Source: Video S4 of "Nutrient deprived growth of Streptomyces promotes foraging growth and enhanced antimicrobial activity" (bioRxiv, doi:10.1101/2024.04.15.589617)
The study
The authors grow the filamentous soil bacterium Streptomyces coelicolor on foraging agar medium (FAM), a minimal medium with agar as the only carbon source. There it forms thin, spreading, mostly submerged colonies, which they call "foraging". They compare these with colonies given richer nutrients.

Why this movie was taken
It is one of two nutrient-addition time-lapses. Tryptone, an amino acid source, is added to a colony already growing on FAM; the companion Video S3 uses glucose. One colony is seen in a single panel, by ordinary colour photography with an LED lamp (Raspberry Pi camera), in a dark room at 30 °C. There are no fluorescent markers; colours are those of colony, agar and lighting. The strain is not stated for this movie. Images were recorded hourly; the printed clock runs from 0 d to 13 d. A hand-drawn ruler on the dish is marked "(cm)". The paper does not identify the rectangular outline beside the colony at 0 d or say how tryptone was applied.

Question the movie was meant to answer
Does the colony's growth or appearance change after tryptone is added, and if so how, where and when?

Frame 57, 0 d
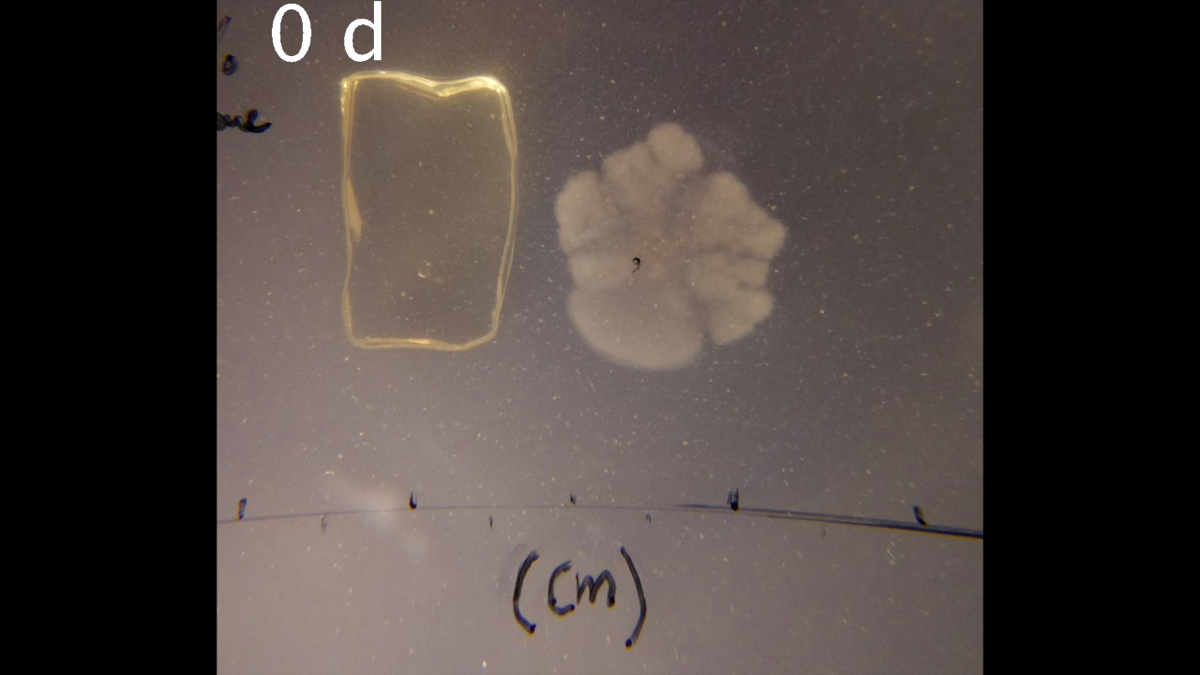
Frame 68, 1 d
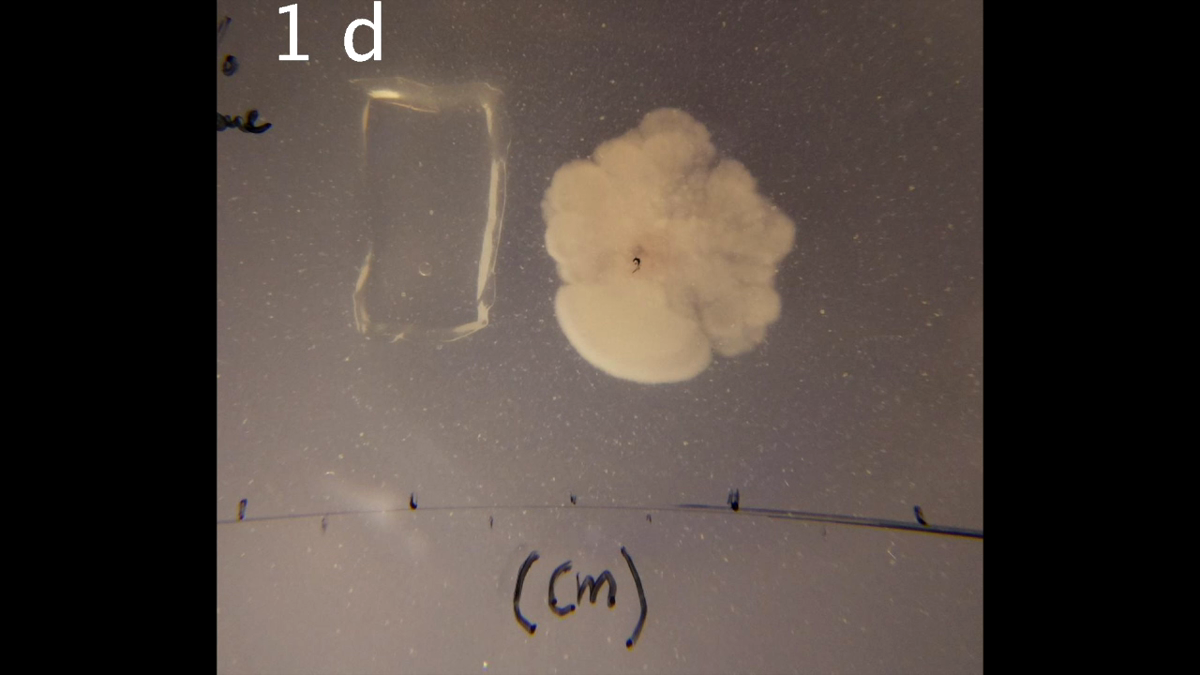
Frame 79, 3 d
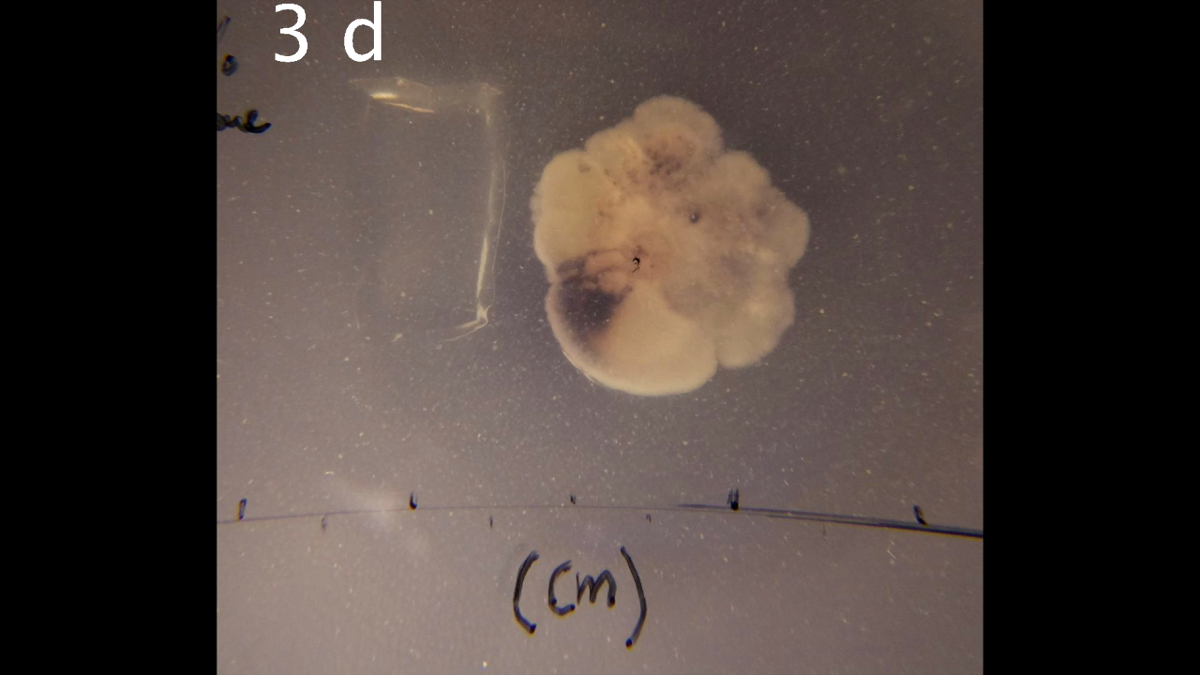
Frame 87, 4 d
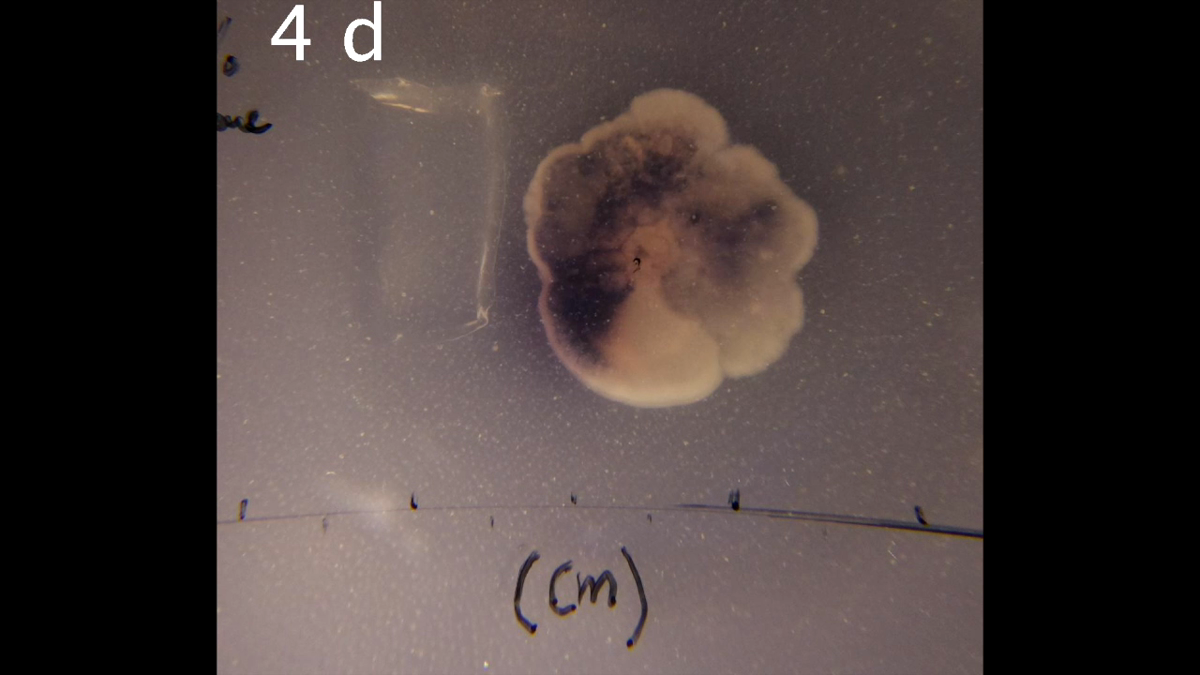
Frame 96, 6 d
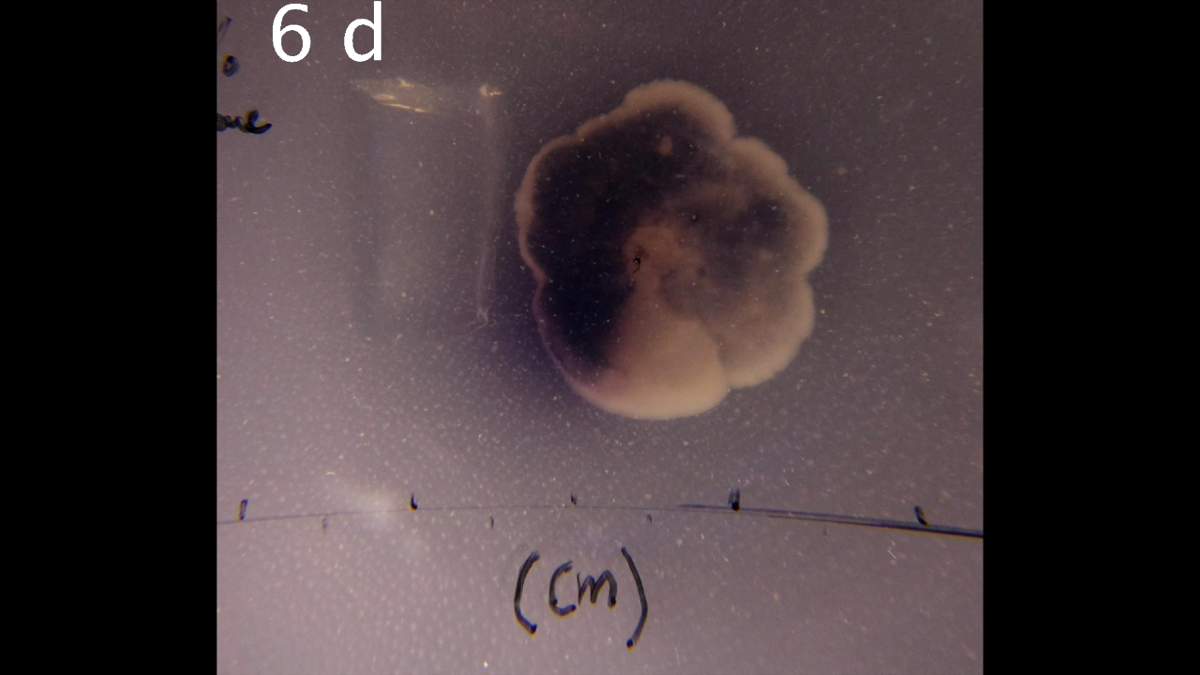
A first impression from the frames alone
One smooth sector contains both the earliest and the most resistant mycelium for pigmentation, with one diffuse and one sharp border. Seen: the lobe is already distinct at 0 d, with a rounded edge and no internal clefts, and becomes especially dense after addition. Its facing half is the first to turn deep purple, while its other half is still pale at 13 d. The dark/pale transition inside the lobe is gradual, whereas its border with the neighbouring far lobes is sharp. Inference: sharp lobe borders suggest lineages, but a graded border inside a lobe suggests a local cue such as nutrients, acting on a variant that responds unusually strongly. This weakens the notes' idea that the pale half is itself a separate lineage. An unseen lineage boundary blurred by exported pigment remains possible.

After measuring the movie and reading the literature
One colony lobe darkens both early and late
In one bacterial colony fed tryptone from one side, half of a single smooth lobe turned purple about a week of clock time before its other half finished lagging and about a day before most other regions, but whether a hidden lineage or the food gradient divides the lobe was not tested.

The claim needs three tests no movie can supply: regrowing the two halves, sequencing them, and measuring tryptone. Cause is therefore untested. What follows is one lobe in one colony.

Tryptone sits left of a foraging Streptomyces colony. The lower lobe is smooth from the first frame and thickens most. Its block-facing half is first to darken among seven regions at all five thresholds tried; at the middle one, frame 76 against 83 for left lobes nearer the block and 89 for the lobe's other half. That early-late contrast is real. It is not wholly private to the lobe: a sliver across the near cleft follows within one to three frames.

The pale half is late, but 'most resistant' holds only in part. It is least purple by hue around frame 100, yet far lobes are later at the two deepest brightness thresholds and the hues are equal at the end. The sharp far border is mainly a difference in thickness that predates the purple (brightness ratio 0.81 before, 0.71 at the end). A smaller hue step grows there later (1.43 to 1.63 at frame 100), well below the change across the graded border. So 'sharp means lineage, graded means nutrient' is a weak contrast.

Is the graded border nutritional? At frames 78-90 it is a straight radial line, fitting that better than equal distance from the block's edge, midline or centre, though the margin over the centre is small; by frames 110-120 equal distance from the edge fits better. Both halves thickened two frames apart but purpled thirteen apart. One small dark wedge later fans outward within the pale half. In one of three other movies, glucose feeding, the first dark wedge lies away from the block along an older seam; the exact pattern repeats in none.

I lean to radial territories with different pigment readiness, blurred by spreading pigment (45%), over one variant responding steeply to the gradient (35%). Against my reading: no seam or hue step precedes the border, angle and distance are nearly inseparable within the lobe, early purple crosses the cleft, and the late border follows the block.

The nearest opened work is the source preprint. Fig 2F shows this colony at two times, and the text reports pigmented sectors and tryptone-induced purple; other sectors sequenced carried only point mutations. Onset order and border behaviour are what remain new. Patterned pigment pathways and variants are known in this species, so this is a modest new case.

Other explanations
(A) First reader's: one uniform variant with a steep response to the tryptone gradient, about 35%. For: within-lobe onset slope 0.209 v 0.028 frame/px elsewhere, no prior seam, late contour parallel to the block edge. Against: radial early border, plateau and ramp, nearly simultaneous thickening, fan wedge. (B) Gradient with age or density differences and no variant, about 12%. For: early purple spans the cleft into the sliver. Against: nearer left lobes later; peak brightness alike in both halves (about 163-172). (C) Pigment spread from the dark half: likely for the later broadening (13-26 to about 45 px), additional to A or the best reading; cannot explain which half began. (D) Imaging artefact alone, about 5%: ruler fixed; right-bottom background 93 to 88. Against complacency: left-bottom background fell 123 to 81, so late brightness is weaker evidence than onset. Another unnamed cause, about 3%.

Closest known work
Nearest: the source preprint 10.1101/2024.04.15.589617 (opened). Same: foraging sectors, some pigmented, and purple after tryptone. Left as new: the order of onset, an early and a late half in one lobe, the early radial border, and that the sharp edge is mainly density. PMC8262882 (opened passages): S. coelicolor antibiotic and developmental promoters fire in outward waves and disturbed gradients disorder them; concentric reporters, not fed foraging sectors. PMC11923614 (opened passages): pigment-altered mutants arise in S. coelicolor colonies, more in the interior; no side-feeding or borders. PMC13538131 (opened passages): review saying foraging lacks that genomic instability. Not opened, search openings only: PMC9046218 (deletion mutants that overproduce antibiotics), PMC10958774 and PMC5059437 (sectors and mutant clones in expanding colonies).

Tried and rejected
Whole-colony distance rule: only r=0.52 outside the lobe, and nearest lobes not first. Sharp far border as a pure pigment border: rejected, mostly prior density; but 'no pigment step there' is also rejected by hue. The ratio test finds a known strong edge in S3 (0.98 to 0.08). Seam under the graded border before pigment: none in brightness, view or hue. 'Only the smooth lobe is early': rejected, the sliver across the cleft is nearly as early. 'Pale half is most resistant': holds by mid-movie hue, not by deep brightness thresholds. Phase correlation on colony texture gave spurious shifts; ruler used. Automatic edge fits at the late rim jumped between specks, so no claim on rim sharpness.

